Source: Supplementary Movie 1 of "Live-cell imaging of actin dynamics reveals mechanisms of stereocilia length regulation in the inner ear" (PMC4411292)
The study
The authors film sensory hair cells in cultured utricles (a balance organ of the inner ear) from C57Bl6/J mice aged 2-5 days, to learn how actin behaves over days in stereocilia, the actin-filled projections on the hair cell's apical surface.

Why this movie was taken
It gathers the live-imaged cells that the authors put in one of their classes. Cells were transfected by gene gun with EGFP-β-actin (shown in grey; brighter means more labelled actin) and imaged from about 24 h later by spinning-disc confocal, one z-stack per hour, for 62-92 h. The movie is a grid of boxes, each a maximum intensity projection of one region of interest; the lower right box holds text. Magnification is the same throughout. Brightness and contrast were normalised in every frame, so grey levels should not be compared directly between times; some boxes are blank or only noise in some frames. No clock or scale bar is shown in the frames seen.

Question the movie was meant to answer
Where is labelled actin within the stereocilia of each cell, and do its position and the stereocilia's length change over time?

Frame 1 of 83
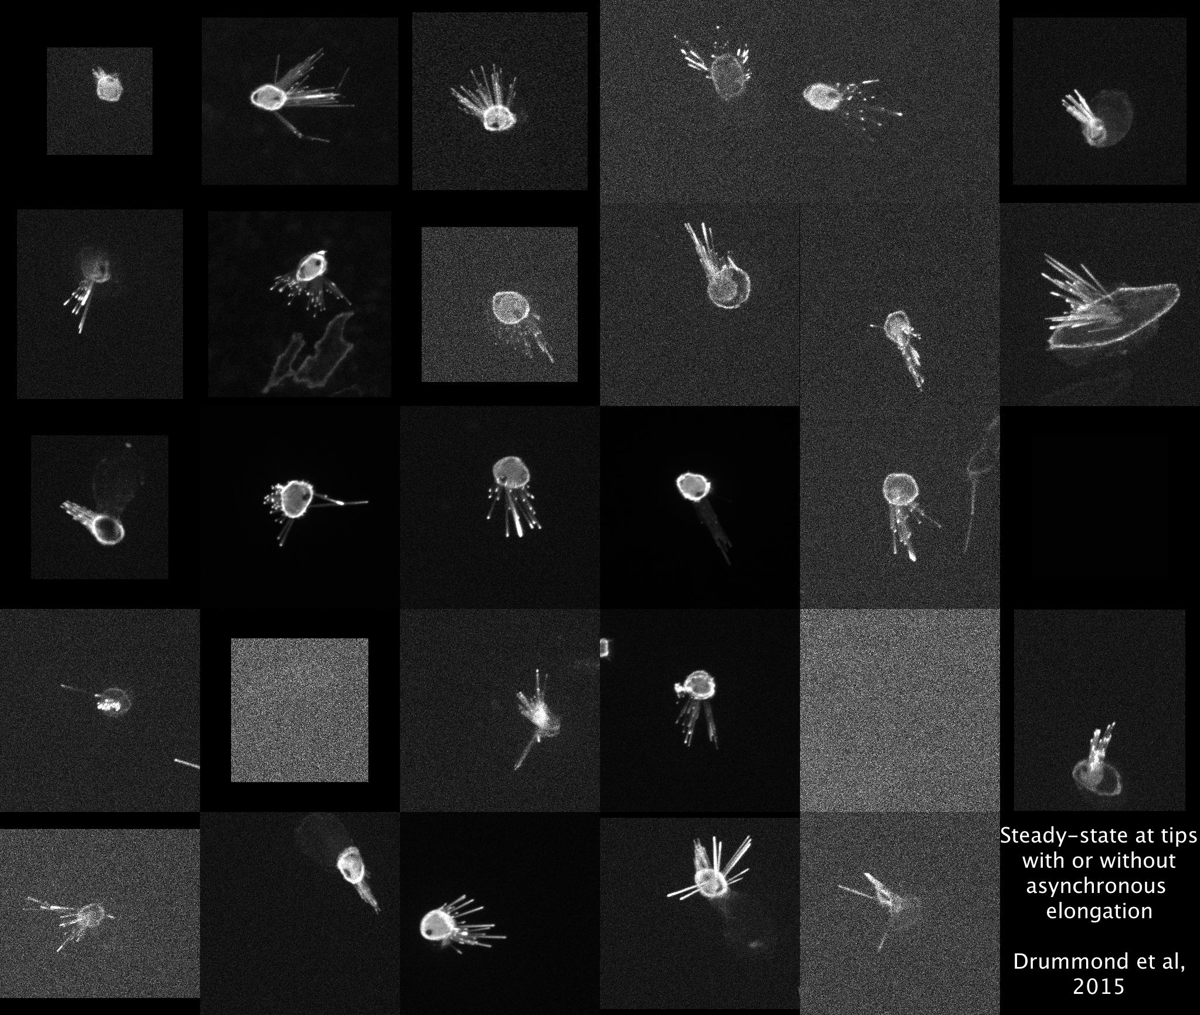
Each box holds one or two sensory hair cells of the neonatal utricle, whose stereocilia detect head movement when deflected. A stereocilium is a membrane-wrapped rod of parallel, crosslinked actin filaments with their barbed (fast-growing) ends at the tip, rooted in the cuticular plate, an actin meshwork under the apical surface. Bundles are graded in height, so each stereocilium must set and hold its length. EGFP-β-actin made after transfection marks where new subunits enter: a treadmilling core should carry label steadily from tip toward base, whereas a stable core should keep it confined to sites of exchange or growth.

About a day after transfection, actin has already entered in two patterns. In many cells the stereocilia carry compact spots at their distal ends above dim shafts, which suggests recent incorporation mainly at tips. In others, such as the widely splayed bundle in the bottom row, the shafts are labelled along much of their length, perhaps because those stereocilia were assembling or thickening while the probe was expressed. The cuticular plates and apical cell borders are also labelled, outlining rounded cell tops. The authors class these cells as steady-state at tips, with or without asynchronous elongation, but one time point cannot show turnover or growth.

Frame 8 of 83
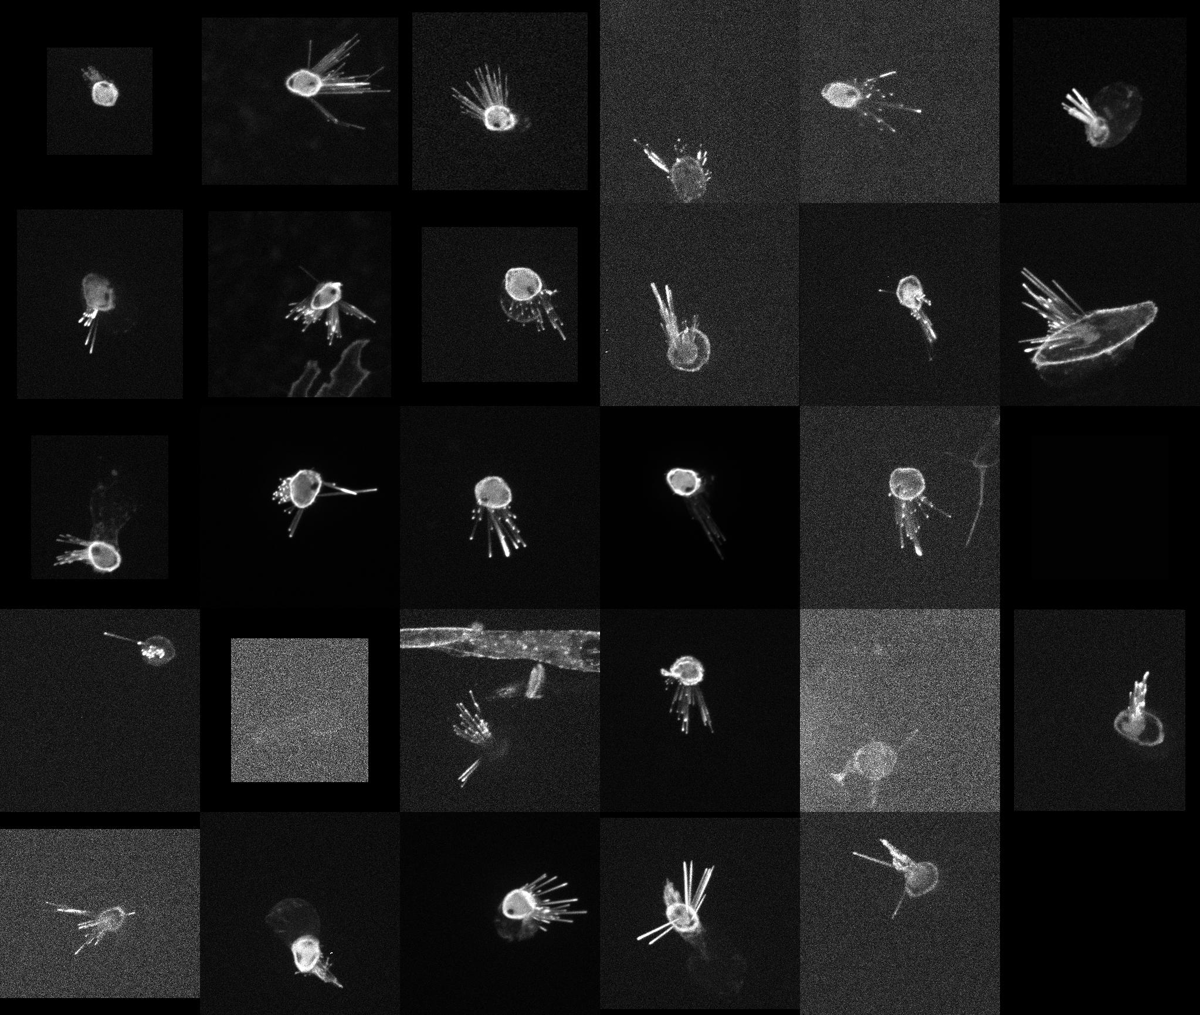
Over roughly seven hours, most stereocilia keep their length and their labelling pattern. In the cell with both spotted and filled projections near the middle of the grid, labelled actin stays in compact spots at the same tips while the filled stereocilium beside them stays filled. The splayed bundle in the bottom row likewise remains labelled along its shafts. No band of label visibly advances toward the bases.

This fits actin exchange confined to the tips, but the test is still weak. Earlier fixed-tissue work proposed that the core treadmills through in about two days, which would move label only about a seventh of a stereocilium's length in this time.

Some cells are probably still accumulating EGFP-β-actin: one in the fourth row, lost in noise at first, climbs steadily out of it and now shows a cuticular plate and faint projections. Slow displacement is probably tissue drift, since whole bundles move with their cell tops; the jump shared by nine regions in the last hour is the recording being recentred, and says nothing about the cells. A fourth-row cell's apical surface fades while its tips stay sharp, probably because it is leaving the imaged depth.

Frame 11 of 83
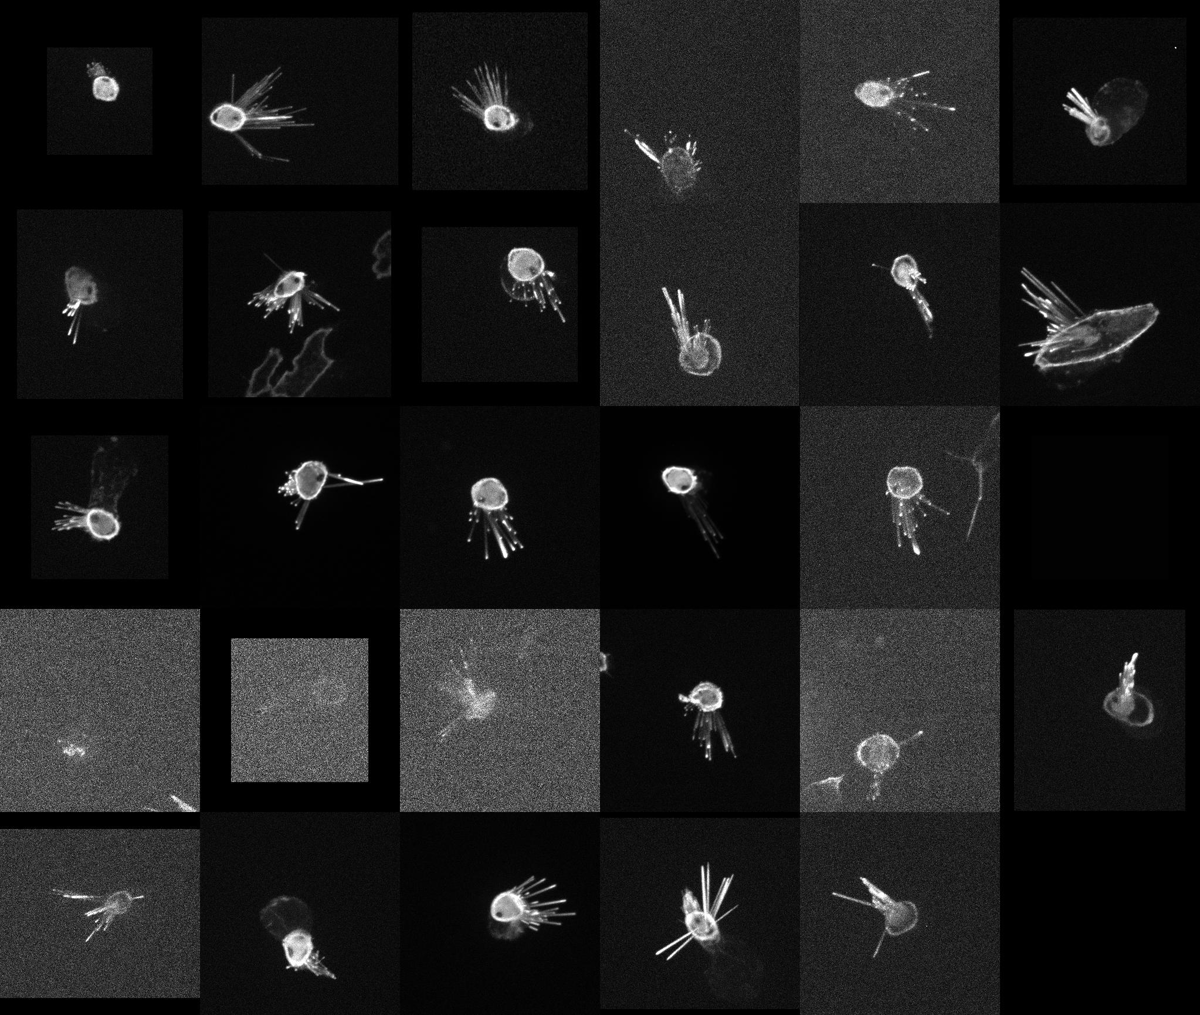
Most hair cells hold their stereocilia at constant length and keep tip actin compact over these three hours. In the third-row cell with spotted short stereocilia and long, more filled projections, the spots stay at the tips without spreading down the dim shafts, and the splayed bottom-row bundle keeps its labelled shafts. Ten hours of imaging would move a two-day treadmill only about a fifth of the length. The earlier note undersold the test, though: EGFP-β-actin was probably made for many hours before imaging, so a treadmilling core should already carry label well below the tips. Compact spots argue for a stable core with exchange at its distal end.

Bundles that jump, such as the second in the top row, travel whole with their cell tops after hours of slow drift the other way, so the recording was recentred on them and the cells did not move abruptly. The fourth-row cell whose apical surface had faded shows it again beneath blurred stereocilia, which supports a depth shift rather than actin loss.

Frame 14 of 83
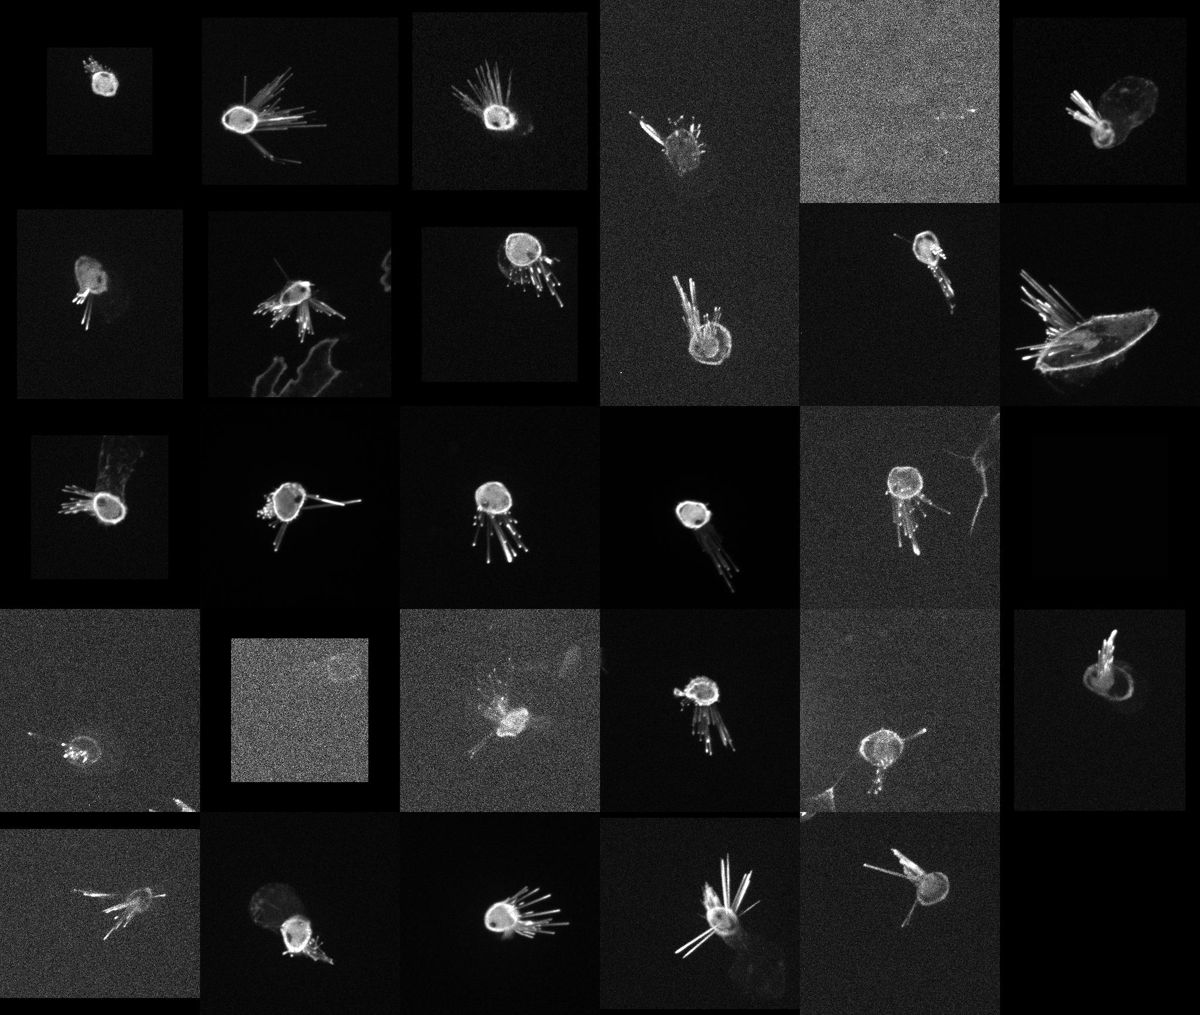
The hair cells go on holding actin placement, and nearly all hold stereocilium length, now about 13 hours into imaging. In the third-row cell with spotted short stereocilia, the long filled projection keeps its length as the whole cell shifts, and its neighbours' spots stay distal. The fifth cell in that row likewise keeps discrete tip spots above dim shafts, as expected if actin exchanges at the tips while the crosslinked core stays put.

The fifth cell in the top row abruptly loses its apical surface and shafts from view, leaving a few spots where distal ends lay. Disassembly would be unlikely to spare only the tips, so the cell top probably moved out of the imaged depth, although damage cannot be excluded. Conversely, the first fourth-row cell now shows its apical outline and a longer projection beside its spots, more likely a return to focus than growth. The fifth cell in that row behaves differently: its cell top and projections keep strengthening hour after hour with little change in sharpness, as expected if it is still accumulating the probe.

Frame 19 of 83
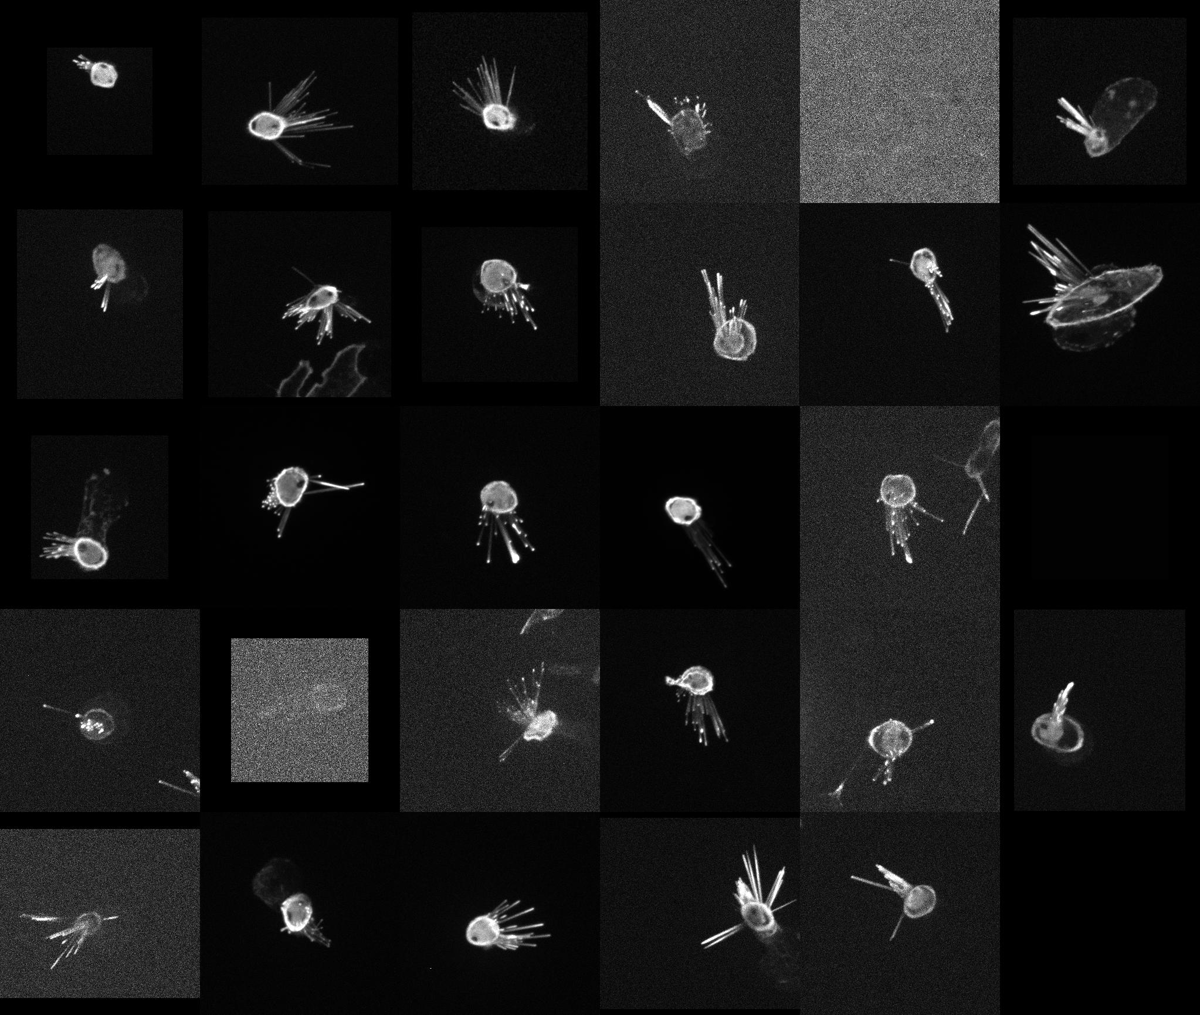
The hair cells still confine labelled actin to the distal ends of many stereocilia, but individual stereocilia are now lengthening, about 18 hours into imaging. In the third top-row cell, a stereocilium standing apart on one flank reaches further from the cell top over these hours, and the tall central ones lengthen with it, while shorter ones on the other flank do not. Tilt of the whole cell would not lengthen only some members of a bundle, so this is probably elongation by actin added at the barbed ends. In the third third-row cell, the spots stay distal and the strongly labelled long projection has begun to creep outward, about 5% further than at the start. A two-day treadmill would by now have labelled over a third more of each core, so the persistently dim shafts of its neighbours strengthen the case for a stable core beneath a small dynamic tip zone.

The first second-row cell has slightly shorter-looking stereocilia, but its body shifts with them, so tilt probably foreshortens the bundle in projection. The third fourth-row cell regains sharp tip spots, most likely on returning to focus. The fifth top-row cell has lost even its remaining spots, leaving depth shift and cell loss unresolved.

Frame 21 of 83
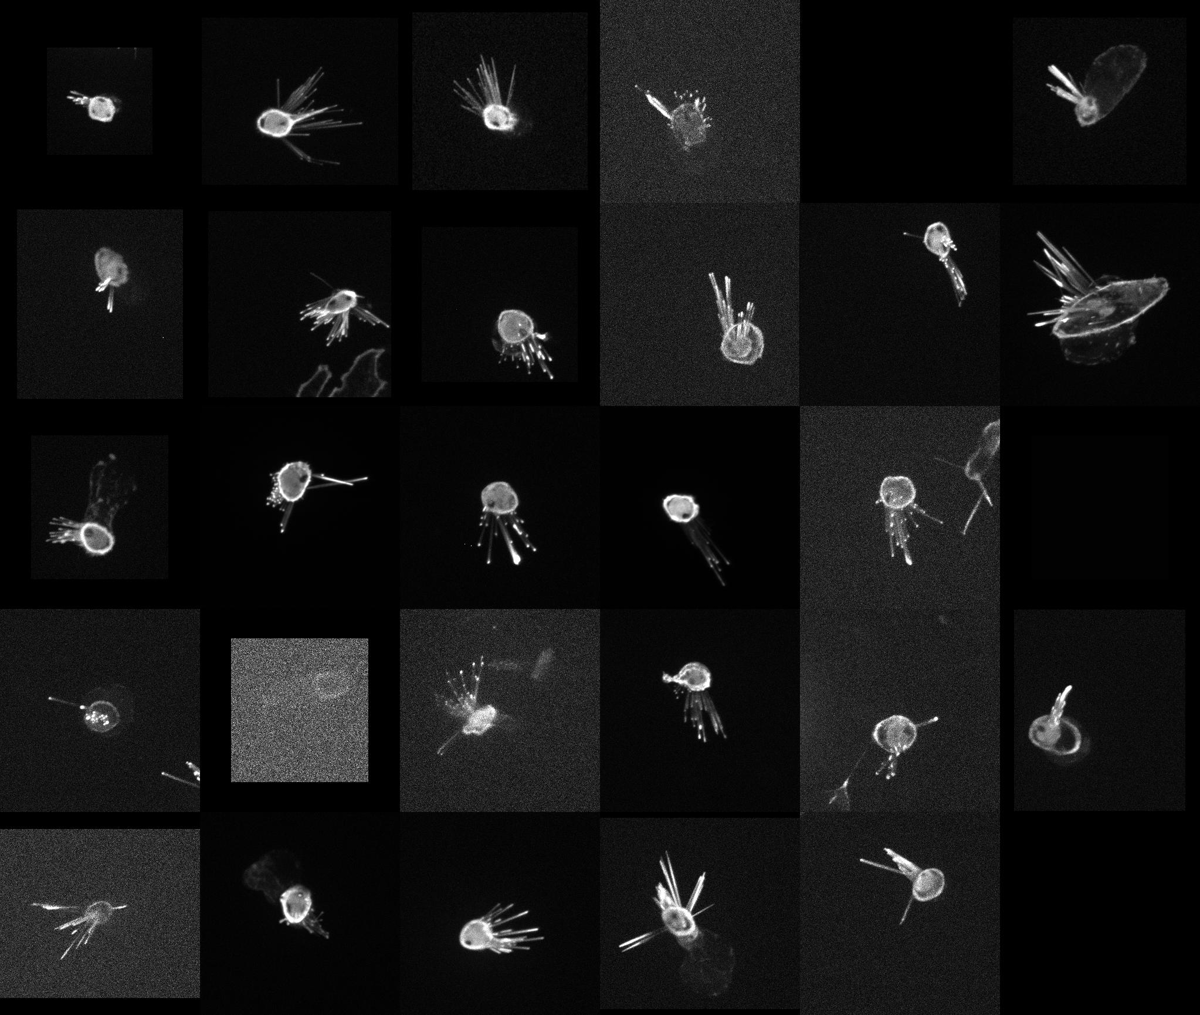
The hair cells keep labelled actin in place over these two hours, and most keep their stereocilium length. In the fifth third-row cell, the spots along the staggered bundle remain compact above dim shafts. Two hours is only about 4% of a two-day treadmill, so this interval alone says little about core turnover. The flank stereocilium of the third top-row cell continues to lengthen, already enough to see, while shorter stereocilia in the same bundle stay put. Growth is therefore set stereocilium by stereocilium, not for the whole bundle at once.

The abrupt shifts of the third second-row cell in the second hour and the fourth bottom-row cell in the first are not movements of the tissue. Each follows hours of slow, steady drift the other way and carries the whole cell back, so the recording was recentred; this also brings the latter's faint cell body more fully into view. They say nothing about how firmly the bundles are anchored.

The fifth top-row region is now blank, so the fate of its cell cannot be read from this absence.

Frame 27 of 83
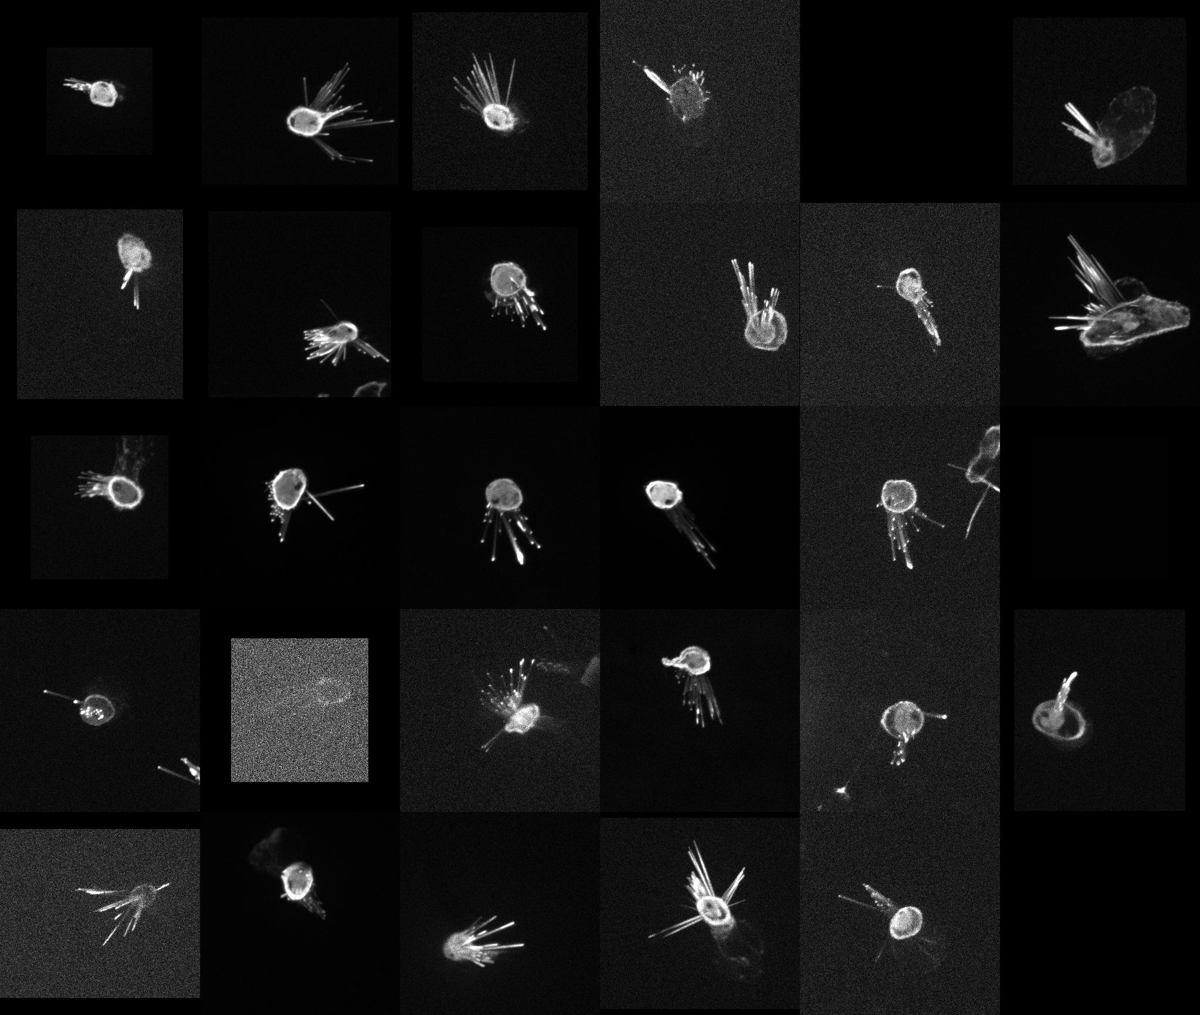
Labelled actin stays distal while one stereocilium in the third third-row cell visibly elongates, now about 26 hours into imaging. Its broad labelled end moves outward through these six hours and now reaches about 11% further from the centre of the cell top than at the start, whereas the spotted stereocilia around it have hardly moved. The shaft beneath grows dimmer relative to the tip. Addition of new actin at the tip would give this; a two-day treadmill would instead have carried label through more than half of each core. In the third top-row cell the flank stereocilium also keeps lengthening.

The second third-row cell splays two long projections into a V while both stay straight. Stereocilia are known to pivot at their narrow bases, so this is probably a change in angle rather than growth.

The last bottom-row cell dims abruptly in the first hour but its bundle keeps nearly the same reach. The fifth second-row region dims in the same scan, so a change in imaging or depth explains this better than damage. Beside the fifth fourth-row cell, a neighbouring process draws its fan-shaped end into a compact spot, suggesting that actin outside the bundles can reorganise within hours.

